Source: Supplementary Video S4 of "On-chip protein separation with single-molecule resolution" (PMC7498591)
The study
The authors build a silicon and glass chip with channels 50 µm wide and about 0.65 µm deep. Part of the separating channel holds a polyacrylamide gel cured in place with UV light; a stretch at its far end is left uncured. Fluorescently labelled, SDS-denatured proteins are driven along the channel by a voltage and filmed by widefield microscopy.

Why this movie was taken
It examines the end of the gel, where proteins would have to pass on to any downstream sensor. No cells are filmed. The sample is purified bovine serum albumin labelled with Atto647N, a red-excited dye shown in greyscale; bright spots are labelled proteins. The applied bias is 30 V. One panel, 512 by 512 pixels, about 136 × 136 µm (about 0.267 µm per pixel), acquired at 19.31 frames per second. No clock, scale bar or gel-edge mark is visible in the supplied frames. It is not stated whether every acquired frame is included.

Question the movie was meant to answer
How do individual labelled proteins move within the gel and at its exit when the voltage is applied?

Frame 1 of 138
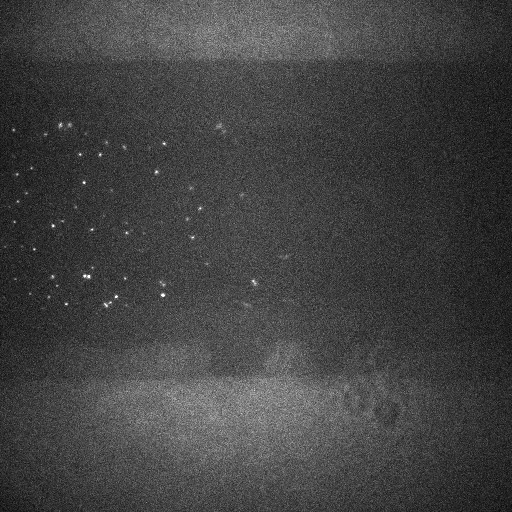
This system is purified bovine serum albumin, a roughly 66 kDa protein, unfolded by SDS and tagged with Atto647N. Bound SDS generally gives proteins a strong negative charge, so the field from the 30 V bias should pull them toward the anode. In polyacrylamide, each chain must thread through a mesh of pores, which slows larger proteins more and hinders diffusion; in uncured solution that sieving is lost. The channel is only about 0.65 µm deep, so molecules stay near focus and can be followed individually. The experiment asks what happens to their motion where the gel ends.

At this moment dozens of proteins occupy a lane about 50 µm across, matching the channel width. On one side most are compact points, so they move little during one exposure (at most about 52 ms), as expected for chains held by the mesh. Farther along the channel the proteins become sparse and several are smeared or broken up, and beyond them almost none are resolved. This probably marks the gel exit, where freed molecules move too fast to form a sharp spot, although few may have arrived yet. Brightness varies, perhaps through differing dye number, clustering or motion. One frame cannot show direction, speed or whether any molecule is stuck.

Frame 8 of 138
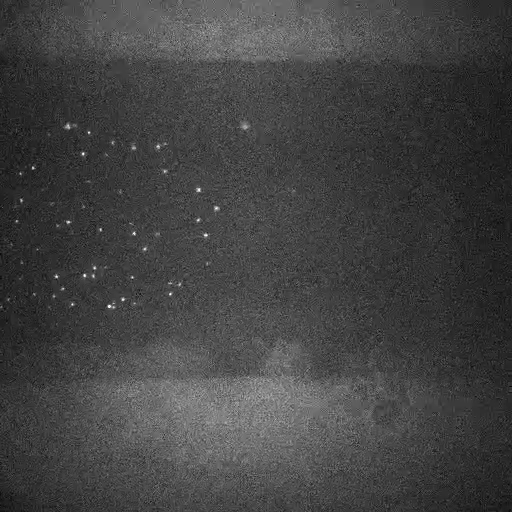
The field is now carrying the proteins along the channel toward its far end, and they speed up as they go. Deep in the gel most compact spots advance only about 1 to 2 µm in the roughly 0.36 s, assuming no frames were dropped, and one hardly moves, as expected for chains slowed or briefly held in tight pores. Nearer the exit, neighbouring proteins cover about 2 to 4 µm, and a blurred one farther on about 7 µm.

Two leading proteins show the release itself: each first moves steadily, then accelerates, smears into a streak along the channel and fades from clear view. This supports the earlier idea that freed molecules move too fast to form sharp spots. Because speed rises over many micrometres, the gel probably thins gradually, perhaps from incomplete curing at its edge. A local change in field strength or fluid flow could also contribute. No pile-up at the exit is evident.

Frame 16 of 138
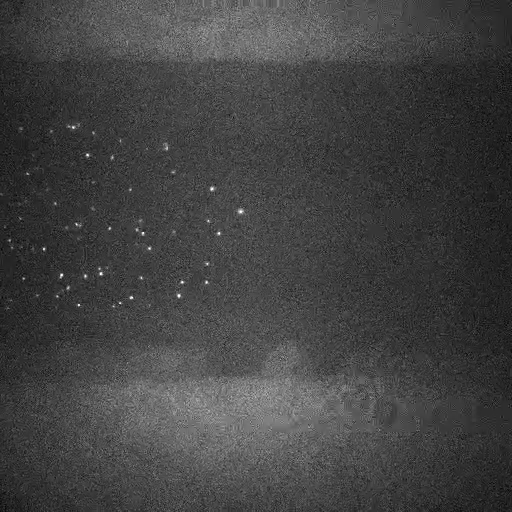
The proteins keep drifting toward the exit, but the mesh holds individuals very unevenly. Deep in the gel most advance about 1 to 2 µm in roughly 0.41 s, whereas the leading compact protein covers about 6 µm and others near it 3 to 4 µm. The blurred protein ahead of them smears and vanishes within about four frames, probably through fast motion, although bleaching is possible.

Position alone does not set speed. Two proteins that start about 2 µm apart separate, one moving about 7 µm and the other 3 µm; the faster one smears during a quick advance, then sharpens again as it slows. One protein deep in the gel hardly moves while its neighbour advances about 2 µm, and a dim one near the exit also stays put while others advance beside it. Such stop-and-go motion suggests patchy pores or brief entanglement, with sticking to the channel surface an alternative. Gel therefore probably still reaches this region, unevenly, which refines the earlier idea of simple gradual thinning.

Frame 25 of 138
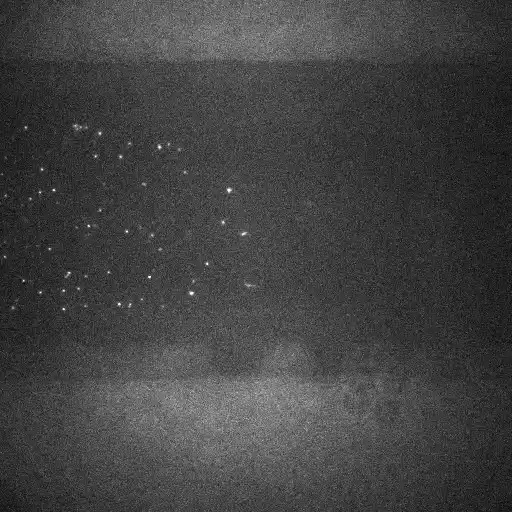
The gel continues to release single proteins while holding others at about the same distance along the channel. The leading protein advances about 1 µm per frame, then speeds up to roughly 3 to 4 µm per frame, smears, and is now at most a faint trace about 18 µm from its starting point. It fades before its fastest stretch, so motion blur may not be the whole cause; partial bleaching of several dyes is possible. A second protein travels about 12 µm in the 0.47 s and has just become a streak.

Between their paths, about 5 µm from the second one's start, another stays fixed throughout, and deeper in the gel one barely moves while a neighbour leaves it behind by about 2 µm. A field or flow change along the channel alone would not explain this, so local trapping in the mesh, or sticking to the wall, is likely. Other deep proteins still creep about 2 µm.

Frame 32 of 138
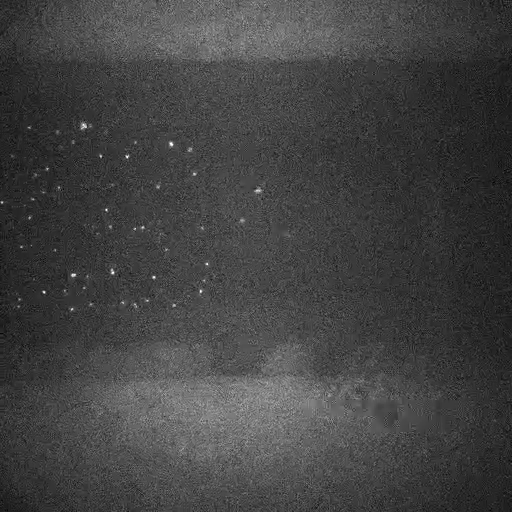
The gel's end keeps releasing proteins one at a time, and the release now looks strongly tied to position. Three proteins at the front all accelerate over roughly 0.36 s: the leader goes from about 0.7 to over 2 µm per frame, streaks, and ends as a faint trace; the bright one behind it advances about 7.5 µm; the third starts at only 0.3 µm per frame and reaches about 1.4. Each passes about 1.3 to 1.6 µm per frame at a similar distance along the channel, within several micrometres, and dims or lengthens there. This favours a mesh that loosens near its end over chance escape alone. The earlier streaked protein is lost within a few frames.

One protein just behind this zone has not moved, while a neighbour to its side advances about 2.5 µm, so individual trapping or wall sticking persists. Deeper in, a protein draws level with a slower one, after which only one spot remains; bleaching, blinking or overlap could explain that.

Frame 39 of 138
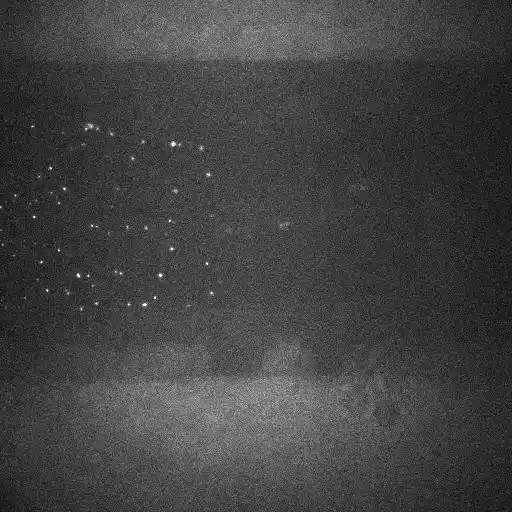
The gel's end is letting another protein go, and this one can be followed well into its release. Over about 0.36 s it covers roughly 27 µm, its pace rising from about 2 to 6 or 7 µm per frame. It dims into a streak about 4 to 5 µm long, a little under its last frame-to-frame step, so motion blur explains much of the fading. The protein behind reaches about 2 µm per frame at nearly the same distance along the channel where the leader had that speed, supporting a position-dependent loss of drag. Since the leader is still accelerating, the transition probably extends over tens of micrometres.

Upstream, retention remains individual. The stalled protein has still not moved, while another starting almost level with it advances about 7 µm and blurs. The spot left when one protein had drawn level with a slower one now resolves into two again: the brighter part barely moves as a dimmer one, which had come up from behind, draws about 1.5 µm ahead. One chain has therefore overtaken a nearly pinned one, and no cluster need have come apart.

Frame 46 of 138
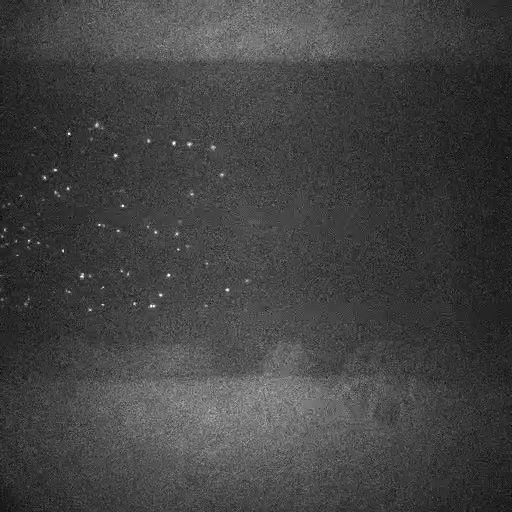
The gel's end finishes one release and lets another protein slip out faintly. The fast leader stays traceable for two more frames, covering 7 to 8 µm in each, about 140 to 150 µm per second and little more than its last step before, so it may be levelling off at its speed in free buffer. The mid-lane protein that had just blurred runs on about 11 µm, at up to roughly 2 µm per frame, and fades to a faint streak. Over about 0.36 s, most deep proteins creep about 1 to 2 µm, while compact ones at the front advance about 4 µm. A dim one near them, first resolved just after the interval began, moves about 1 µm per frame. This gradient again fits a mesh that loosens toward its end.

Trapping persists. The long-stalled protein remains fixed. The overtaken, nearly pinned protein stays put as its passer draws about 4 µm ahead, though both lie in the same stretch of gel. That favours local holding, in tight pores or on the wall.

Some proteins appear mid-gel with no visible upstream source, then drift normally, and one upstream fades without streaking. Their dyes are probably entering or leaving dark states, or bleaching in the latter, so disappearance alone does not prove release.

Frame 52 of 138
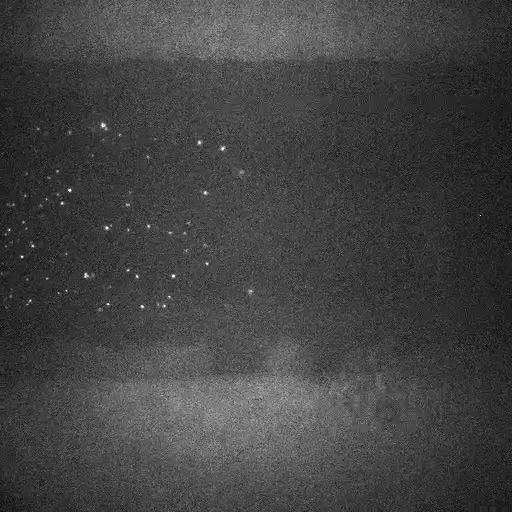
The loosening end of the gel lets another protein go. The leader covers about 10 µm in roughly 0.26 s, reaching about 2.4 µm per frame as it becomes a dim streak, and is barely traceable in the current frame. A fainter mid-lane streak also runs out early in the interval; its source is not clear. Two behind the leader, on opposite sides of the lane, advance 5 to 6 µm. Both quicken, then broaden and dim at nearly the same distance along the channel, again pointing to drag lost with position. Deeper proteins creep about 1 to 2 µm.

The long-stalled protein remains fixed. The nearly pinned protein that had been overtaken dims within a few frames and drops out of view without moving or streaking, while its passer drifts about 2.6 µm farther. Its dyes have bleached or entered a dark state, so the chain is probably still held there. Another drifting protein fades out briefly, then brightens again where its steady motion would have carried it, which supports reversible dye blinking, so protein motion continues through gaps in visibility.

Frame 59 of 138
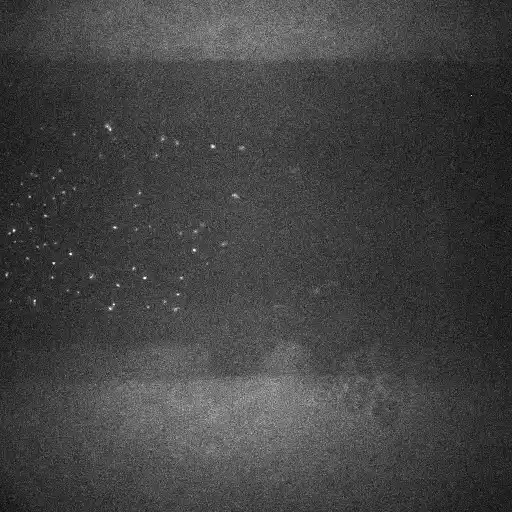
The gel end releases proteins across the lane, while the mesh behind it keeps most creeping. The two blurred leaders, near opposite sides of the channel, advance about 18 and 14 µm in roughly 0.36 s. The farther-travelled one goes from about 1.5 to at least 3.5 µm per frame late in the interval, and both become faint streaks. A third, dimmer protein covers about 14 µm and streaks too. Their overlapping passage, with no queue behind, suggests that each chain leaves independently as drag falls.

The next proteins back advance about 4 to 8 µm; deeper ones creep 1 to 2 µm. The long-stalled protein still holds its place, though it now dims.

A bright protein appears mid-gel without a visible approach, within about 0.5 µm of where the nearly pinned one had dropped out of view, then creeps only about 0.5 µm as others pass nearby. It is almost certainly the same held chain, its dyes back from about 0.2 s in a dark state. They had not bleached, and the chain had not been released.

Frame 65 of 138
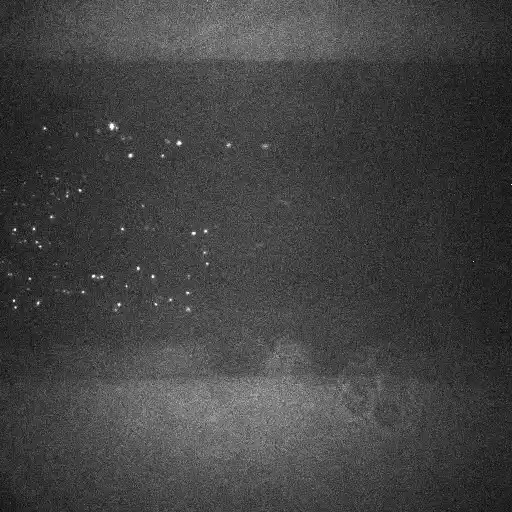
The gel's end keeps releasing proteins, but individuals differ somewhat in where they speed up. Over about 0.31 s, the leader nearest one channel wall advances about 6 µm and stays compact. The mid-lane leader, which starts slightly behind it, covers about 13 µm, and its last step of roughly 4 µm turns it into a faint streak. A dimmer protein farther across, starting farther back, moves nearly 10 µm. Two leaders seen near that same wall at the start of the movie quickened at about the usual distance, so a denser gel on this side is not established. The slower, brighter spot could instead be a larger cluster, or a chain held back individually.

Deeper in, the long-stalled protein stays fixed and brightens again, so its earlier dimming was not permanent bleaching. A drifting protein beside it vanishes for one frame and returns on its path, again fitting dye blinking. Mid-gel, one spot stays put as another emerges from it and moves about 2 µm ahead; overlap or cluster separation remain possible. No queue forms.

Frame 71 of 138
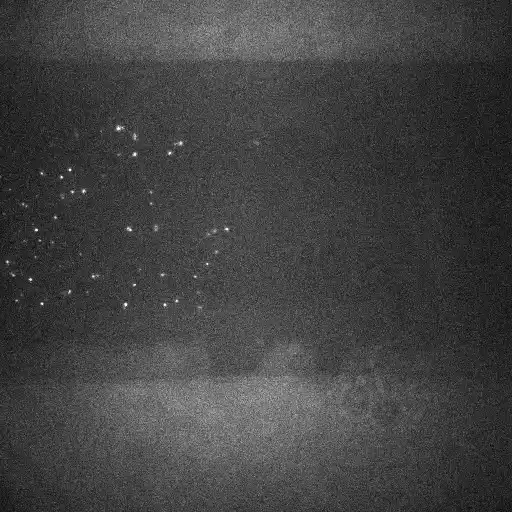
The gel end near one channel wall releases its compact leader, which runs at about 2 to 3 µm per frame, becomes a faint streak and is then lost. The protein behind it, on almost the same line, quickens from about 1 to 2 µm per frame, broadening and dimming about 4 to 5 µm before the leader had reached that pace, close to where mid-lane proteins do. The late release was therefore probably a property of the leader, perhaps a larger cluster or a chain briefly held, rather than of lingering mesh at this wall.

Mid-lane, one front protein advances about 4.5 µm and closes on a neighbour that moves only 2.5 µm, so drag probably varies over a micrometre or two. Deep proteins creep about 1 to 2 µm.

The long-stalled protein stays fixed. Its neighbour vanishes for two frames, then returns farther along its path, again fitting blinking. Upstream, a very bright spot dims, briefly resolves into two, and brightens while drifting about 2 µm; it is probably several dyes on associated or overlapping chains.

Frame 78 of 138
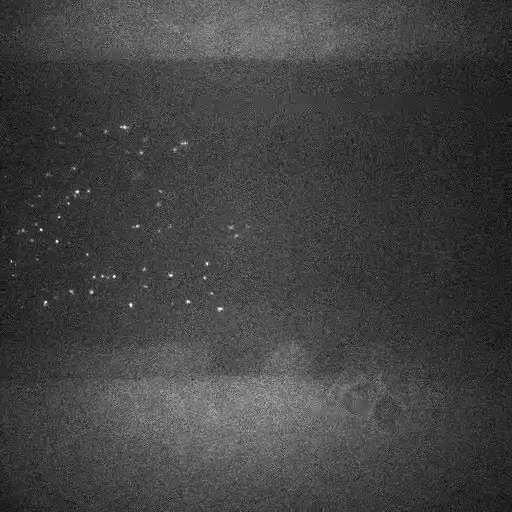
The field keeps driving proteins through the gel, and hindrance still differs from chain to chain. Near one wall, the broadened leader moves about 2 µm per frame and is lost within a few frames. Two behind it creep only about 1 µm in roughly 0.36 s, while a protein at a similar distance near the opposite wall advances about 3 µm. One of the two is the nearly pinned chain, which another has just overtaken again; the second pauses alongside for about 0.2 s, then moves on. Two held chains do not show that the gel is denser on this side.

Mid-lane, one protein starts about 1.5 µm behind a neighbour and finishes over 1 µm ahead, advancing about 7 µm against 4.5. Drag or chain-matrix interaction therefore differs over very short distances. Near the far wall, a dim protein brightens while advancing about 5 µm, probably by dye recovery, so its dimness was not speed blur.

The long-stalled protein remains fixed. Upstream, up to four spots line up about 1.5 µm apart, the rear near the earlier stationary spot; they may be chains leaving one cluster or sharing a favourable path.

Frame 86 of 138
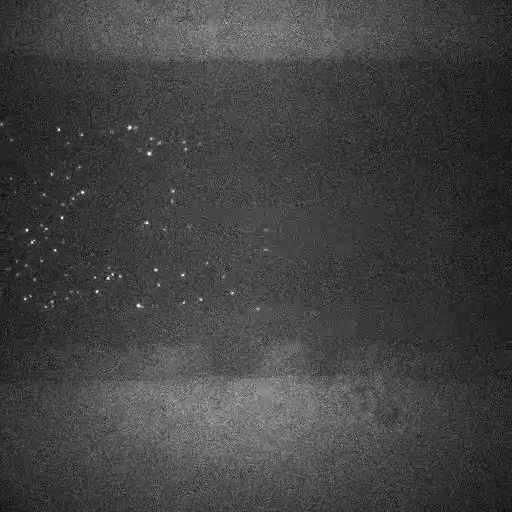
The loosening gel end releases mid-lane proteins again: two leaders accelerate, streak and fade. Over about 0.41 s, the bright protein near one wall advances about 10 µm, its pace rising from roughly 0.7 to 2 µm per frame, then dims as it reaches the distance where two mid-lane proteins also look smeared.

Near the opposite wall, the protein that had overtaken the nearly pinned chain separates clearly from it and draws about 4 µm ahead, while the pinned chain stays put, flaring and then dimming. A follower advances about 3 µm and draws level with it, about as far as a protein at similar distance across the lane. Mobile chains therefore travel much the same on both sides, and the slow motion here is an individual hold.

The long-stalled protein stays fixed while another, about 4 µm to its side, passes it. Upstream, the front three aligned spots advance about 1.5 µm with little change in spacing, consistent with chains moving separately through similar gel. Most of the deepest proteins still creep about 1 to 1.5 µm.

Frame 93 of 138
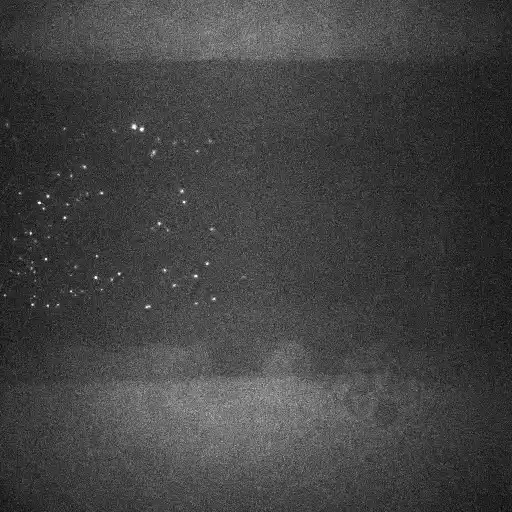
The gel end releases its last leaders, leaving the fast zone almost empty. The mid-lane streaks fade within a few frames, while the bright protein near one wall also dims and is lost. The one behind it advances about 7 to 8 µm, quickening from about 0.7 to 2 µm per frame, and streaks almost exactly where that leader had dimmed. This repetition on the same side again supports drag falling with position.

Behind them, front proteins advance about 3 to 6 µm in roughly 0.36 s, and deep ones about 1 to 2 µm. The long-stalled protein brightens without moving, as others pass to its side. Upstream, the rear spot near the aligned chains is also fixed throughout, while two ahead drift 1 to 1.5 µm; this fits a persistent pinning site or a bound cluster.

Near the opposite wall, the nearly pinned protein flares for a few frames, then drops to almost nothing in place. It has gone dark and recovered before, so dye switching is the likeliest cause. Elsewhere, a spot appears mid-gel and then drifts normally, probably through dye recovery.

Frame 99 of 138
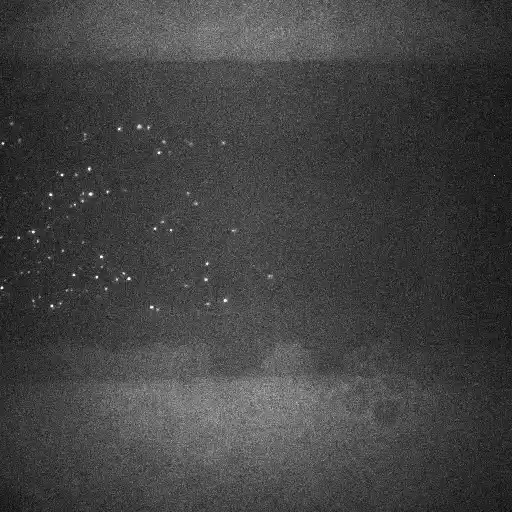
The gel is between releases again. The previous wall-side protein lingers as a faint streak for about two frames and is then lost, while the next leader is still gathering speed. That leader advances about 7 µm in roughly 0.31 s, its pace rising from about 0.7 to 1.5 µm per frame, and it has not yet streaked. Other front proteins cover about 3 to 6 µm and the deepest ones mostly 1 to 2 µm, so the gradient in drag persists.

On opposite sides of the lane, two elongated spots each resolve into a pair. In both, a dim part draws ahead, by about 3 and 1.5 µm, while the brighter part creeps only 1 to 1.5 µm. In the wider pair the dim chain had closed from behind a few frames earlier, so it is overtaking; the other pair could be the same or a cluster shedding a chain.

The long-stalled protein and the rear spot upstream stay fixed, while a neighbour draws level beside the former. Ahead of the rear spot, a protein appears abruptly and then drifts about 1 µm, while another, nearer the front, briefly brightens and vanishes without streaking; dye switching probably explains both.

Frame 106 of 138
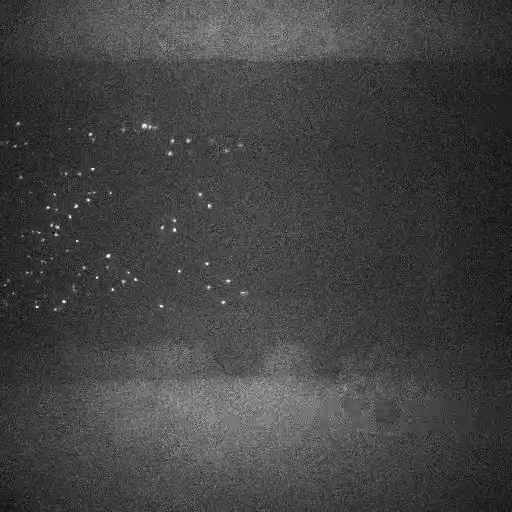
The gel end releases two more proteins, leaving its outer stretch nearly empty again. The leader toward one wall quickens to about 2 µm per frame, streaks and is lost by the third or fourth frame. The mid-lane leader fades into a faint trace that travels about 11 µm in uneven steps before vanishing, so some mesh may still catch it there.

Behind them, drag differs over short distances. In a mid-lane trio only about 2 to 4 µm apart, one protein advances about 3 µm and draws level with the front one, which moves only 1 µm. The long-stalled protein stays fixed, and the neighbour that had come level is now about 6 µm ahead, so the field still drives movement beside it. The fixed rear spot upstream also holds.

Near the other wall, a bright spot flares, then resolves so that three spots drift together about 1.3 to 1.6 µm. Dye recovery and separating or overlapping chains could explain this. Two proteins appear without an upstream source and then drift, again fitting dye recovery.

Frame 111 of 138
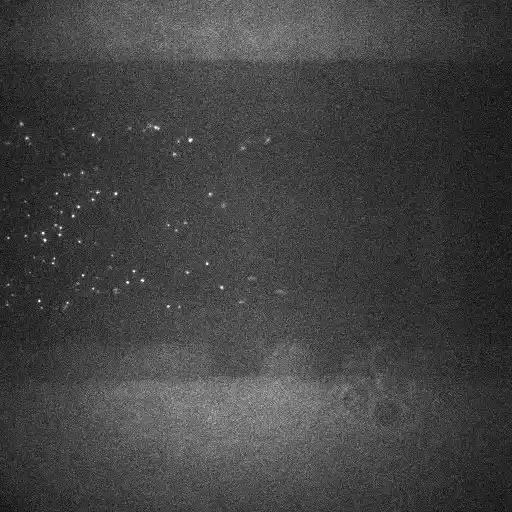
The gel end is releasing another small group near one wall. Over about 0.26 s the leader advances nearly 10 µm, its pace rising from about 1.4 to 2.4 µm per frame as it becomes a dim streak. Two behind it cover about 6 and 5 µm and also blur, while the next advances about 3 µm and stays sharp, again fitting drag that falls with position. Toward the opposite wall, the leading protein advances about 7 µm and its neighbour 4.5 µm.

The long-stalled protein has not moved as others pass beside it. In the mid-lane trio, the protein that had drawn level now leads by over 2 µm, while the one it passed creeps only about 0.5 µm, so hindrance is individual rather than shared by neighbouring chains.

A dim spot appears about 2.5 µm ahead of another and then drifts with it at nearly constant spacing, favouring dye recovery over a cluster separating. Another front protein dims, then brightens after moving under 1 µm, again probably through dye blinking rather than speed blur.

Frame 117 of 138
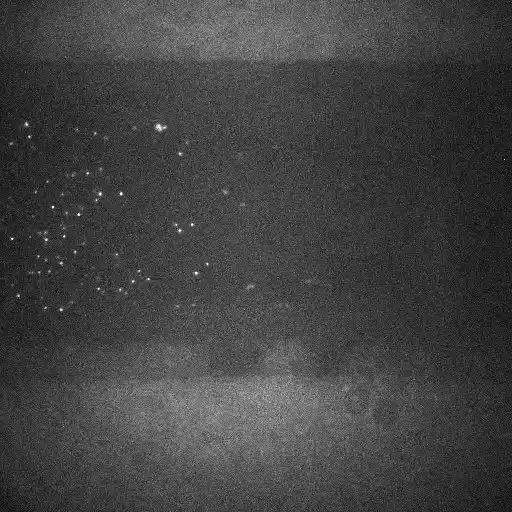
The gel end keeps releasing proteins on both sides of the lane. Near one wall, over about 0.31 s, the earlier leader is lost, while the already blurred protein behind it advances about 15 µm, its pace rising from 1.5–2 to about 4 µm per frame as it fades to a faint streak. The sharp one following quickens from about 0.3 to 2 µm per frame and now streaks too. Toward the opposite wall, the leader streaks and is lost within a few frames and its neighbour advances about 9 µm, dimming at a similar distance, which again links release to lower drag.

The long-stalled protein remains fixed while a neighbour advances about 2.4 µm toward it. In the mid-lane trio, the front and rear proteins move about 2 µm but the middle one only 1 µm, so hindrance remains individual.

Near the opposite wall, the nearly pinned protein stays bright for about four frames, then drops out of view in place as a dimmer follower creeps on; it has flickered like this before, so another dark state is likely. Farther back, a spot dims, then flares and resolves into parts while drifting only about 1 µm, suggesting a slow multi-dye cluster or overlapping chains.

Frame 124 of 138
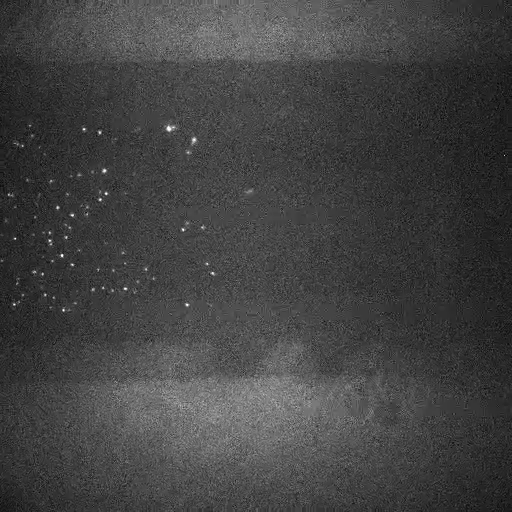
The loosening gel end clears its current leaders, so the outer stretch is nearly empty again. The wall-side streak is lost within a few frames, and a mid-lane one travels roughly 9 µm before fading out. The protein behind it advances about 6 µm in roughly 0.36 s, its pace rising from about 0.5 to 1.6 µm per frame; it brightens before becoming a dim streak, so dye output and motion both shape its signal.

The long-stalled protein remains fixed while its neighbour advances about 4 µm and passes it, only about 2.5 µm to the side. In the mid-lane trio, the rear protein moves about 3 µm and overtakes the middle one, which creeps under 1 µm. Both support individual trapping or wall binding over a shared change in field or flow.

Near the opposite wall, the bright cluster dims and recovers while drifting about 2.5 µm. Ahead of it, a bright spot returns abruptly less than 1 µm beyond where the nearly pinned protein had gone dark, so that chain is still held and dye switching explains its absence.

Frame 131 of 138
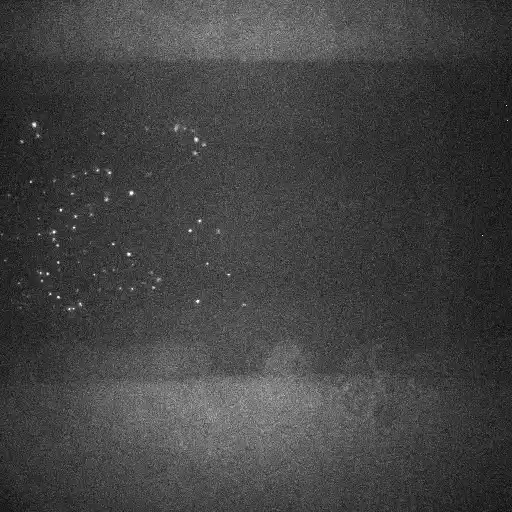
The gel end releases one more protein, a mid-lane leader that quickens from about 1 to over 5 µm per frame, stretches into a faint streak and is all but lost within about 0.36 s. This leaves the outer stretch empty, with no queue behind. Another leading protein, nearer one wall and dim, becomes visible only late in the interval, with no clear upstream path.

The long-stalled protein stays fixed while its neighbour draws about 4 µm further away. In the mid-lane trio, the front protein advances about 4 µm, the one that had overtaken about 3 µm and the overtaken one about 2 µm, so hindrance remains individual.

Near the opposite wall, the cluster flares, dims and resolves into several faint parts strung along the channel, suggesting separating or overlapping chains. Beside it, the nearly pinned protein, bright again, creeps only about 0.5 µm. Mid-gel, a spot appears about 5 µm ahead of a bright one, flickers and drifts only about 1 µm; the rear one fades last. This is probably dye switching on two slow chains, rather than one fast jump.

